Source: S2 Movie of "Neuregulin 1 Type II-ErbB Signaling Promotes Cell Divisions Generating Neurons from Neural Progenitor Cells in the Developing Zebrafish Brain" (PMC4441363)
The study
The authors use transgenic zebrafish embryos, live imaging, an ErbB inhibitor and morpholino knockdown to examine how neurons arise from neural progenitor cells in the optic tectum, and whether Neuregulin 1-ErbB signalling plays a part.

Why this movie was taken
It is part of the basic description of neurogenesis, with no inhibitor or knockdown mentioned. TgBAC(neurod:EGFP) embryos were injected with -8.6/-8.4neurog1:Gal4VP16 (the text says -8.4), UAS:membGFP and UAS:H2A-RFP plasmids, which label scattered progenitors and the cells derived from them. Green outlines are membrane GFP; red is H2A-RFP in nuclei. neurod:EGFP, also green, marks differentiated neurons, so the two green signals share a colour. Single panel, a narrow strip of optic tectum; the progenitor followed is labelled 3. The text gives live imaging of these embryos from 30 to 45 hours post fertilization; 91 frames would fit about 10 min per frame, but the interval for this movie is not stated. No clock or scale is given. The apical-basal orientation is not labelled in the two frames seen.

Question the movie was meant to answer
How do a labelled progenitor and its nucleus behave over time, does it divide, and if so where and what becomes of its progeny?

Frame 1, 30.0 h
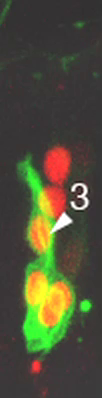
The optic tectum at this age is a pseudostratified neuroepithelium, in which slender progenitors normally stretch between the ventricular (apical) and pial (basal) surfaces. In such epithelia the nucleus travels along the cell with the cell cycle and usually divides at the apical surface, and daughters either remain progenitors or leave to become neurons. Here neurog1-driven Gal4 switches on membrane GFP and H2A-RFP in scattered cells, so shape and chromatin can be followed together. The movie asks where progenitor 3's nucleus goes, whether and where it divides, and what its progeny become.

Progenitor 3 appears to be in interphase: its nucleus is a smooth, elongated oval without condensed chromosomes, lying along a narrow membrane-GFP process, as expected of a radial cell. Whether that process reaches both surfaces is unclear, because neighbouring membranes merge with it. At one end, about three nuclei crowd inside GFP-rich membrane; two overlap, perhaps as sisters or simply at different depths, and none shows a mitotic figure. These cells could be progenitors or young neurons, since neurod:EGFP shares the membrane signal's channel. Two nuclei beside the process carry strong H2A-RFP but little GFP of their own, probably reflecting uneven plasmid inheritance. Apical and basal cannot yet be assigned.

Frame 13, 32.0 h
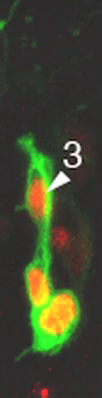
Progenitor 3 is moving its nucleus along its radial process, away from the clustered nuclei and toward the free tip. After about half an hour with little net change it shifts by roughly one nuclear length, fastest between about 30.7 and 31.3 h. Part of this is shared with the tip, which also advances, but the nucleus still gains on it. A neighbouring H2A-RFP-rich nucleus travels the opposite way and dims, probably by changing depth, so drift alone cannot explain both movements. This fits interkinetic nuclear migration, in other neuroepithelia driven by microtubule motors or actomyosin, though crowding by passing nuclei could contribute.

Nucleus 3 remains an uncondensed oval, so mitosis has not begun. Its membrane now opens around it, with a strand running alongside; the process noted earlier is therefore probably more than one cell's. One clustered nucleus elongates toward the process, while the other two overlap, and short-lived fine protrusions leave the cluster's far end. Polarity remains unassigned.

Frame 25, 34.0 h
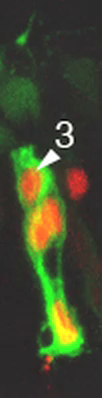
Progenitor 3's nucleus has paused near the free tip while two nuclei from the former cluster migrate up beside it, so neighbouring cells are at different stages of nuclear movement. The first moves more than one nuclear length, mostly between about 32.7 and 33.0 h; the second follows, and by 33.7 h both overlap just below nucleus 3. The third stays behind. Each traveller probably belongs to its own radial cell: by 33.3 h two membrane-GFP strands run back toward the foot around an unlabelled gap, likely filled by unlabelled cells. This supports interkinetic migration with attachment retained, though neuronal translocation is possible for the travellers. No chromatin condenses, so no division is evident.

The neighbouring H2A-RFP-rich nucleus reverses direction and brightens. Round, diffusely green, H2A-RFP-negative cells appear beyond the tip, probably neurod:EGFP neurons brightening or entering the focal plane. They hint that the tip faces the basal, neuronal side, but the opposite foot's broad, protrusive shape could also be a pial endfoot, so polarity stays open.

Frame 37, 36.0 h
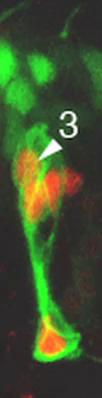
The cells are now sorting into two nuclear positions: three nuclei are held near the tip, while the remaining one settles into the foot. Nucleus 3 keeps its place as the tip edges outward. The two travellers separate, one dropping back around 34.3 h and returning by 34.7 h, so nuclear movement is not strictly one-way; they then stay beside or just below nucleus 3. The column lengthens modestly, its shared membrane-GFP shaft thins, and a fine strand still links the right-hand traveller to that shaft, supporting retained attachment.

The foot nucleus changes from a narrow wedge to a broad shape filling the foot by about 35.3 h. If the foot is apical, this could be positioning before division, but I see no clear condensed chromosomes or separating sets; mechanical release from the narrow process is an alternative.

More, brighter neurod:EGFP cells now lie beyond the tip, probably maturing neurons, though focus may contribute. This strengthens the guess that the tip is basal and the foot apical.

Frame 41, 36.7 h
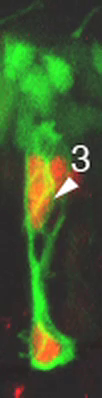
The authors' label for progenitor 3 now passes footward, hinting that its nucleus is starting back down the process, but the chromatin alone does not show this. The marker drops by almost a nuclear length between 36.0 and 36.2 h, then holds. Before and after the drop, nuclei occupy the same three places: upper, right, and lower near the shaft. The place marked after 36.2 h already held a former traveller at 36.0 h, and its lower edge barely moves. The upper nucleus does sink by about a quarter of a nuclear length at 36.2 h and merges with the lower one, so the two may be sliding past each other; an identity swap is equally possible. The other traveller shifts slightly tipward, so the whole column is not simply sinking. If the foot is apical, this could begin the apical return that precedes division in other neuroepithelia, but no nucleus shows condensed chromosomes.

The right-hand traveller's membrane-GFP strand becomes clearer and joins the shared shaft, strengthening the case for retained attachment. The foot nucleus stays broad and undivided; a membrane line crossing it throughout this interval probably comes from an overlapping cell or fold. Fine protrusions appear on the foot's other side.

The neurod:EGFP cells change shape and shift sideways, partly in step with the tip, so some of that is tissue movement.

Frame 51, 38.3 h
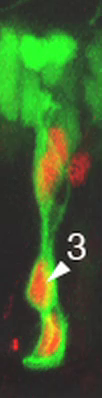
Progenitor 3's nucleus makes a rapid return toward the foot, while its neighbours' nuclei stay near the tip. At 37.0 h it separates clearly below both former travellers, then overlaps them again at 37.2 h, so the first descent is hesitant. It then drops more than one nuclear length down the shaft in about ten minutes, by 37.3 h; it slows at once, covering only about two-thirds of a nuclear length in the next hour, and at 38.3 h is held just above the foot nucleus. The jump occurs between frames while chromatin overlaps, so identity rests partly on the authors' marker.

This fast, directed phase resembles the pre-mitotic apical migration of zebrafish retinal progenitors, which depends on actomyosin, lasts 5 to 30 min and carries the nucleus to the apical surface [PMC2791877]; here the run stops short. It strengthens the guess that the foot is apical. Membrane-GFP still runs tipward from nucleus 3, so its cell probably keeps its basal process. The nucleus remains an uncondensed oval and the four column nuclei stay four: no division yet.

The foot nucleus narrows and the foot becomes hooked, perhaps squeezed by the arrival. The two upper nuclei drift tipward from 37.8 h, and the neurod:EGFP neurons brighten.

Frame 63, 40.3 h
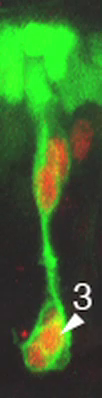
Progenitor 3 completes its nucleus's return to the foot, in steps rather than at constant speed. The nucleus holds above the foot until 39.0 h, drops most of a nuclear length by 39.3 h, and by 39.7 h lies inside the foot overlapping the resident nucleus. The hooked foot rounds up around both, so the narrowing noted earlier probably was crowding. A bursting, actomyosin-like push from behind would fit, but no motor is labelled here.

The resident nucleus yields space, most likely by slipping past nucleus 3 toward the tip: by 40.2-40.3 h dim chromatin sits in its own membrane-lined pocket on nucleus 3's tipward side. A lobe of chromatin at the far apical end comes to lie within one outline with nucleus 3, so it probably belongs to that cell. Overlap from 39.5 h means the two nuclei could have exchanged identities.

Arrival at the foot strengthens the view that it is apical. Nucleus 3 broadens by 40.3 h, perhaps approaching mitosis, but I see no metaphase plate or separating chromatids. Membrane-GFP still runs tipward from the foot, consistent with a retained basal process.

Above, one former traveller slips footward between 40.2 and 40.3 h, possibly starting its own descent. The right-hand strand closes in and flickers, unseen at 40.0 h, thin at 40.2 h and gone at 40.3 h, through retraction, merging or focus.

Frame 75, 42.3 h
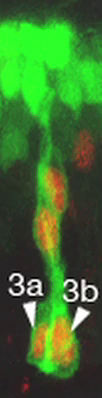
Progenitor 3 divides at the foot, about two hours after its nucleus arrived there. Its cell rounds from about 40.7 h into a smooth sphere of membrane-GFP by 41.2 h. Inside, H2A-RFP draws into a compact mass at 41.2 h and a compact band along the apical-basal axis at 41.5 h, probably condensed chromosomes, although the authors' asterisk partly covers them. The cell is still single at 41.5 h; by 41.7 h two chromatin sets lie in two lobes, 3a and 3b, with a furrow cut deeper from the tip side. Anaphase and most of cytokinesis therefore fit within about ten minutes. This is strong evidence that the foot is apical. The cleavage runs roughly along the apical-basal axis, so both daughters start at the apical side; that alone does not predict fate. By 42.0 h they elongate again along a bright line of apposed membrane, and the shaft above thickens, perhaps as they extend or reuse basal processes.

The undivided resident nucleus drapes over the tipward side and flank of the rounded cell, above an apical pouch empty of chromatin. By 42.3 h chromatin fills part of that pouch beside 3b, so the resident probably kept its apical attachment and slid back once division released the space.

Both former travellers descend, mainly after 41.3 h, so they may be starting their own apical return; neither divides.

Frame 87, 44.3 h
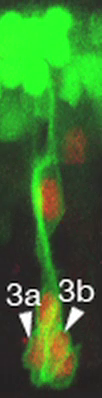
The lower former traveller now makes its own apical return, its fast phase coming about two hours after progenitor 3 divided. Its nucleus descends slowly until 43.3 h, when it stretches into a narrow oval with its leading end in the shaft. It then drops fastest by 43.7 h and slows against the daughters by 44.3 h, nearly two nuclear lengths in all. The stretching suggests squeezing through a tight process, by a push from behind or a pull from ahead. It remains uncondensed and undivided.

The upper traveller sinks slightly until 42.8 h, then stays put, so my suggestion that both were starting apical return now holds for only one. Its cell body bulges beside the shaft and tapers footward; whether it keeps an apical attachment is unclear, so delayed cycling or early neuronal differentiation are both possible.

Daughters 3a and 3b remain apical and return to interphase: 3a's chromatin, a narrow bar just after birth, roughly doubles in width by 43.0 h. The extra nucleus, probably the former resident, now lies on 3b's apical flank behind its own membrane line. Neither daughter shows clear basal nuclear migration or neurod:EGFP-like filling, so their fates remain open. A thin membrane-GFP process still reaches the neuron layer, but its owner is uncertain.

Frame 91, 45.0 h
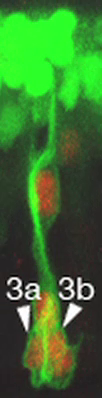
The cluster enters a quiet phase: daughters 3a and 3b remain at the apical foot more than three hours after their birth, with uncondensed nuclei and no clear basal migration. In the zebrafish retina, by contrast, most daughter nuclei move basally within minutes of birth [PMC7538155]. The traveller that descended earlier is held just above them, its nucleus still an undivided oval. Its descent has therefore stalled about one nuclear length short of the surface, perhaps because the daughters and extra nucleus occupy the space. The bright membrane-GFP line between 3a and 3b, present since they separated, still runs to the apical end; apposed daughter membranes are its likeliest source.

The upper traveller stays basal; its small shifts are no larger than its earlier jitter, so it shows no sign of returning. A fine protrusion still extends sideways beside 3b, suggesting active membrane, although its owner is uncertain.

The movie thus supports basal-then-apical nuclear migration followed by apical division of progenitor 3, with identity through the overlaps resting on the authors' labels. Without clear neurod:EGFP filling in either daughter, it ends too early to show whether they become neurons or remain progenitors.

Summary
The optic tectum behaves here as a pseudostratified neuroepithelium, in which cells share a crowded apical surface by moving their nuclei along slender processes. Times assume about 10 min per frame from 30 h. Progenitor 3's nucleus moved basally from about 30.7 h and stayed near the basal tip until about 36 h, joined by two neighbouring nuclei at 33–34 h. By the authors' label it returned in steps, with an uncertain start at 36.2 h, a drop of more than one nuclear length within about ten minutes by 37.3 h, a hold, and arrival in the foot by 39.7 h. The cell was a sphere by 41.2 h, still single at 41.5 h, and two daughters, 3a and 3b, by 41.7 h. The fast drop thus came about four hours before division, whereas retinal nuclei usually reach the apical surface in one 5–30 min run in G2 [PMC2791877]. One neighbour's nucleus descended by 44.3 h and stalled above the daughters without dividing; the other stayed basal. Meanwhile a neurod:EGFP-bright layer appeared beyond the tip, probably through neuronal maturation and addition, with some contribution from focus. Division at the foot and neurons beyond the tip together make the foot apical, matching the polarity the authors label in another movie of this study. The motor driving these movements, probably actomyosin or microtubule-based, is not shown.

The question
The movie answers this partly. It shows the labelled nucleus near the basal tip and later back at the foot (34.0, 38.3 and 39.7 h), and clearly shows a cell dividing at the foot, between about 41.5 and 41.7 h; both daughters lie there at 42.3 h. Compact chromatin is visible at 41.2 and 41.5 h, partly under the authors' asterisk, without a fully resolved plate. Identity rests on the authors' labels at two overlaps, with a former traveller at 36.0–36.2 h and with the resident nucleus after 39.5 h. The daughters' fate is not answered. At 45.0 h both remain apical, with uncondensed nuclei and no clear neurod:EGFP filling, only about three hours after birth. EGFP sharing membrane GFP's channel would also hide weak expression. Without treatment, the movie says nothing about Neuregulin 1-ErbB.

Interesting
1. The apical foot may limit entry. As nucleus 3 arrived and its cell rounded, the resident nucleus probably slipped tipward around it, then slid back into an apical pouch beside 3b after division; a later traveller stalled above the daughters. Crowding could therefore pace apical return, although cell-cycle stage could equally explain the stall. Confidence is low to moderate. Ablating apical cells while tracking nuclei with a cell-cycle reporter would test it.

2. A thin membrane-GFP process spans from the foot region to the neuron layer around and after division. Progenitor 3 may have kept its basal process through mitosis and passed it to one daughter, perhaps biasing fate; in human forebrain, radial glia keep this process in mitosis while neuroepithelial cells retract it [PMC5290330]. Confidence is low, because its owner is uncertain. Single-cell membrane labelling in three dimensions, followed until neurod reporter onset in a separate colour, would test it.

3. Neighbouring nuclei moved basally within a few hours of each other but returned at different times, and one never did. That last cell could be a differentiating neuron or a slowly cycling progenitor. I am fairly confident of the divergence, but not of its cause. Longer imaging with a spectrally separate neurod reporter and a cell-cycle reporter would distinguish them.

